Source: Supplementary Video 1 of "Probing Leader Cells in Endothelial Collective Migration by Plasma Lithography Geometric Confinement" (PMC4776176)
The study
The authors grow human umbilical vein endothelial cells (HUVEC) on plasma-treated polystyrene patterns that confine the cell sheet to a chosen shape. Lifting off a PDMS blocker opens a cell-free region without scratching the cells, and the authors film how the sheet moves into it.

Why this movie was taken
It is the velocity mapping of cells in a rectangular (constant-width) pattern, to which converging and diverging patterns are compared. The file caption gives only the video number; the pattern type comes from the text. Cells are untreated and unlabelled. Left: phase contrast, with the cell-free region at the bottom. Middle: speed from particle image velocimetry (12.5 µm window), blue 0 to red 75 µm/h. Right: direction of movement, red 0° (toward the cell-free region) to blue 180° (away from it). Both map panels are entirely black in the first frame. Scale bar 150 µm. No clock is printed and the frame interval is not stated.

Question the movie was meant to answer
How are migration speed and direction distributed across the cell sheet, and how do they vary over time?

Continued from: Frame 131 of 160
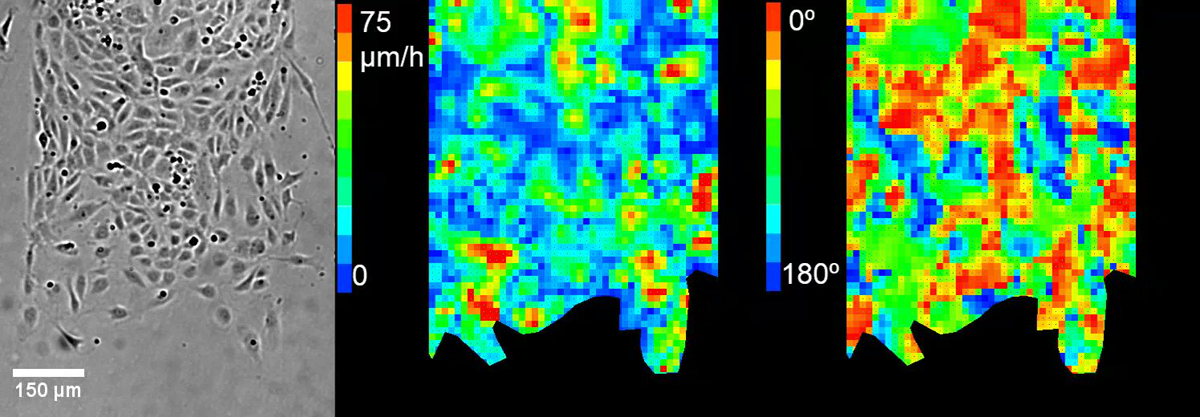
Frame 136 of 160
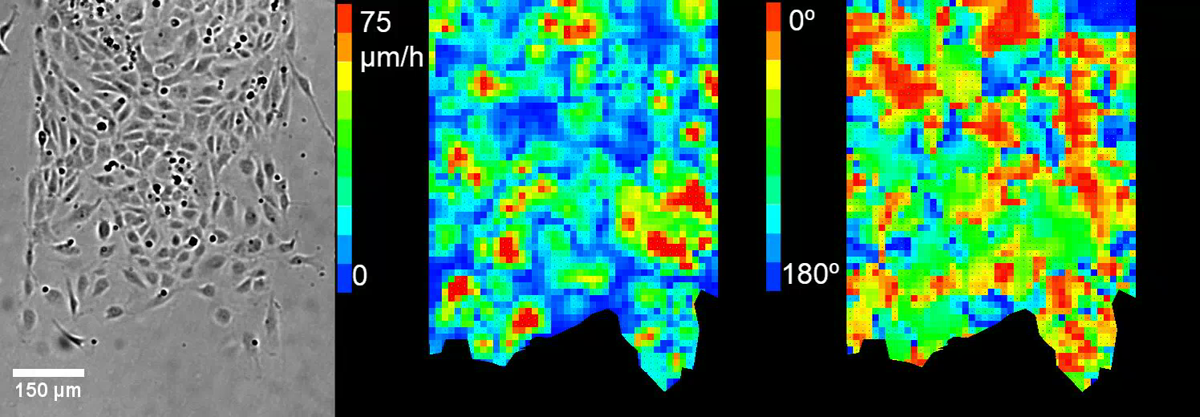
The loose right flank has sped up again, but its cells now move more across the strip than into the open space. Roughly 70-230 µm behind the nearby border, the narrow fast strip has widened to nearly 200 µm. Its headings are mostly sideways, with forward motion kept mainly along its rear and outer side. The sideways motion runs inward, toward the middle of the strip. At the outer edge, a cell that had pointed away from the sheet pulled in by about 20 µm and became compact, and a star-shaped neighbour drew in toward a spindle. Nearer the front, an outlying elongated cell lost its long trailing process while its body stayed in place. Retraction of processes into the sheet therefore probably contributes to the high speed, and the flank is tidying itself more than escaping sideways.

The right corner has regained many forward headings but stays mostly slow, and its cells barely gained ground. This mismatch again argues against towing from the tip. On the left, fast motion has split into cell-sized spots with mixed headings, and the interior's forward alignment has partly broken up. Left of centre, a cell has become dark and oval with a bright rim, possibly rounding for mitosis.

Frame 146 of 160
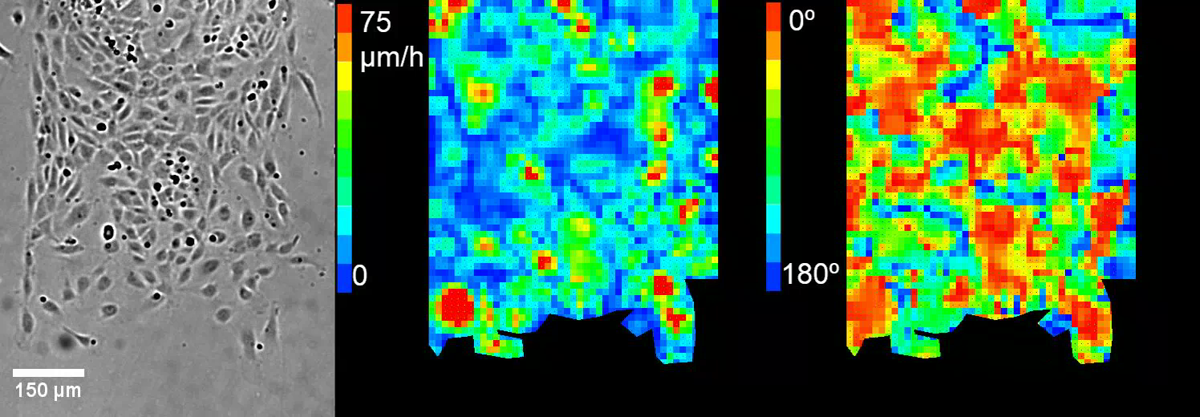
The packed interior has regained a forward bias, its broadest in several notes, but it remains a slow drift: by the end, forward headings cover much of the centre and right interior and reach the central border, mostly at low speed. With no matching advance at the edge, reduced crowding or weak junctional coupling seems likelier than towing.

Faster movement has broken into small groups. The wide sideways patch on the right flank dissolved into a chain of spots, while the right corner surged forward and then partly slowed, its tip cells hardly moving (the shortened map outline is not cell retraction). On the left corner, a fast patch turned forward and persisted. It covers a second-row cell that elongated and advanced roughly 25 µm as a spindle-shaped neighbour became compact, so individual shape change contributes. Ahead of them, the long-standing left tip cell slid about 20 µm along the front toward a piece of debris instead of forward. Beside the right flank, a stray cell's long process shortened.

The dark oval cell rounded up, then became a bright-rimmed oval, strengthening the case for mitosis, though no daughters are separate yet. A brief fast patch appeared over it as it rounded, so mitosis can register as speed.

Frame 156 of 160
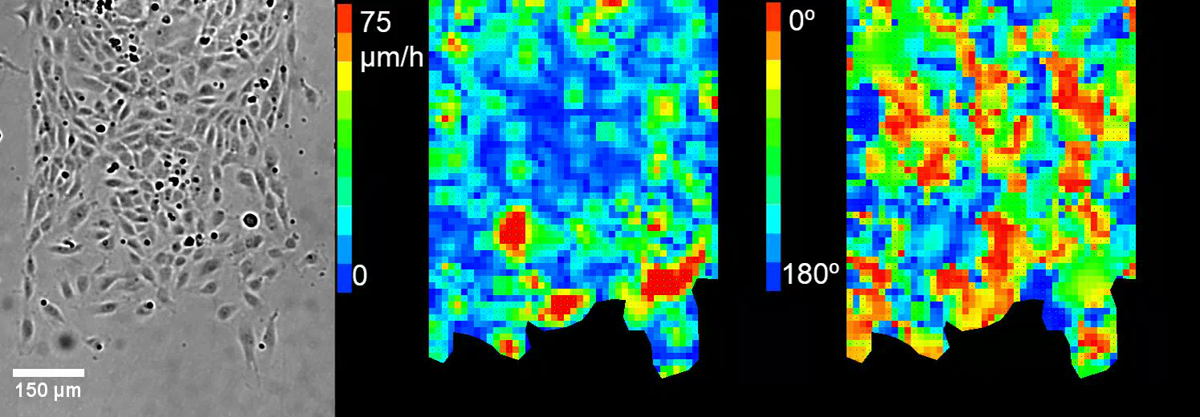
The sheet's forward drift has faded again, and two of its most striking local events now look like cell division. The bright-rimmed oval cell left of centre split into two dark bodies, then two flatter cells, which makes mitosis the best reading. A top-speed patch with a largely backward heading sits over them, so high speed there probably reports daughters separating and respreading, not migration. On the right, a previously spread cell has rounded up inside a bright ring, perhaps entering mitosis too.

Near the right corner, fast cells first headed partly forward, then mostly sideways to obliquely forward. The long-standing tip cell's body stayed in place while its thin leading process lengthened roughly 25 µm, so it explores the open space without moving into it. The left corner's fast patch, which I called persistent, has gone; its elongated cell kept that shape, while the tip cell ahead of it reached the debris and became compact. A fast group at the central border now heads forward, while the packed interior is slow and mixed. The corners keep their leading cells, but these give no sustained guidance to the sheet behind.

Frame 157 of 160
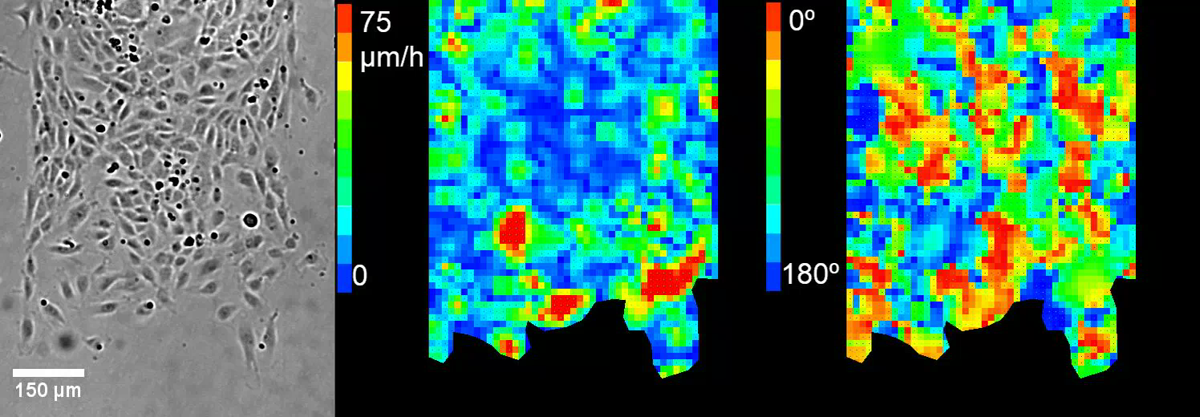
The endothelial sheet shows no measurable change over this single step: cell outlines, the ragged front and the pattern of speeds and headings all match the previous frame. Because the maps are held for several frames and the phase image looks the same too, this is probably a repeated time point, so it says nothing about whether the cells paused.

The fast group behind the slow tip cells at the right corner, and the forward-moving group at the central border, therefore gain no support as lasting streams. Likewise, the rounded cell near the right front is still rounded inside its bright ring, but that cannot be taken as a prolonged mitotic state; entry into mitosis and detachment both remain possible. The view that border cells burst locally without sustained guidance of the packed interior stands, neither strengthened nor weakened.

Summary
These endothelial cells sense open space at one end of their strip, but they answer it more as loosely coupled individuals than as a towed sheet. The front starts nearly straight (frame 1) with a strong forward bias that soon weakens (frames 2-25). By frame 46, one flank surges forward while part of the other turns backward. A front-wide forward alignment appears at frame 71 and breaks up by frame 86; a wider but briefer one follows near frame 91. The right flank then stays active longest (frames 86-126), slows at frame 131, and later draws its outlying cells inward.

Each front corner is held by one cell for most of the movie. The right tip cell takes over around frames 51-61 and remains to the end, with a follower close behind from about frame 106; the left one stands ahead from about frame 46. From frame 1 to 157, the right corner advances roughly 130 µm by cell body and 175 µm by its leading process, the left about 120 µm, the centre only about 50 µm. In other endothelial work, leader cells pull followers through VE-cadherin junctions (PMC8110786); here neither force nor junctions are labelled, and the packed interior does not follow steadily.

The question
The movie answers this for one strip. Averaged over time, speed falls with depth: about 30 µm/h in the front 200 µm, 22 at 200-300 µm and 16 at 300-400 µm, with a slight rise farther back. The front 100 µm outruns the 300-400 µm band in 31 of 32 maps. About half of the front heads within 60° of straight ahead, against about a third deep inside, which is what random headings would give. Free space alone likewise moves mainly the leading edge in another epithelial sheet (PMC3167843). Over time, front speed declines, from about 38 µm/h early to 25 µm/h late, while the interior hardly changes. On top of this gradient, fast patches come and go, and fast cells can move sideways or backward (frames 46, 136). No single wave from the edge is evident.

The interval is not stated, but cell displacements matched to the speed maps suggest roughly 5-7 minutes between new images, about 3 hours in all; each image is held for about five frames. Small stage shifts may tip the headings of slow interior cells, and divisions distort local speed. One rectangular strip cannot show the effect of shape.

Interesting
First, both corners outran the centre, leaving a concave front by frames 131-157, each with one long-lived tip cell. Corner cells may have fewer neighbours restraining them, or looser contacts. Another pattern from the same study also forms tips at both corners (Supplementary Video 2, frames 30 and 75). I am confident of the shape and of the tip cells, unsure of the cause. Replicate strips of several widths, ablation of the tip cell, traction maps and VE-cadherin blockade would test this.

Second, division can look like fast migration: a cell left of centre rounded up and split by frame 156, with top-speed patches over it at frames 141 and 156. Division is very likely; how much it contributes to the maps overall is unknown. A histone reporter and cell tracking, with mitoses masked, would measure this.

Third, slender cells lie along the strip's side borders, especially on the left in frames 106 and 131, parallel to its axis. The adhesive boundary may orient their cytoskeleton, although crowding could do the same. The alignment is fairly clear, its cause a guess. Actin imaging on strips with sharp or graded borders, at several densities, could separate these.

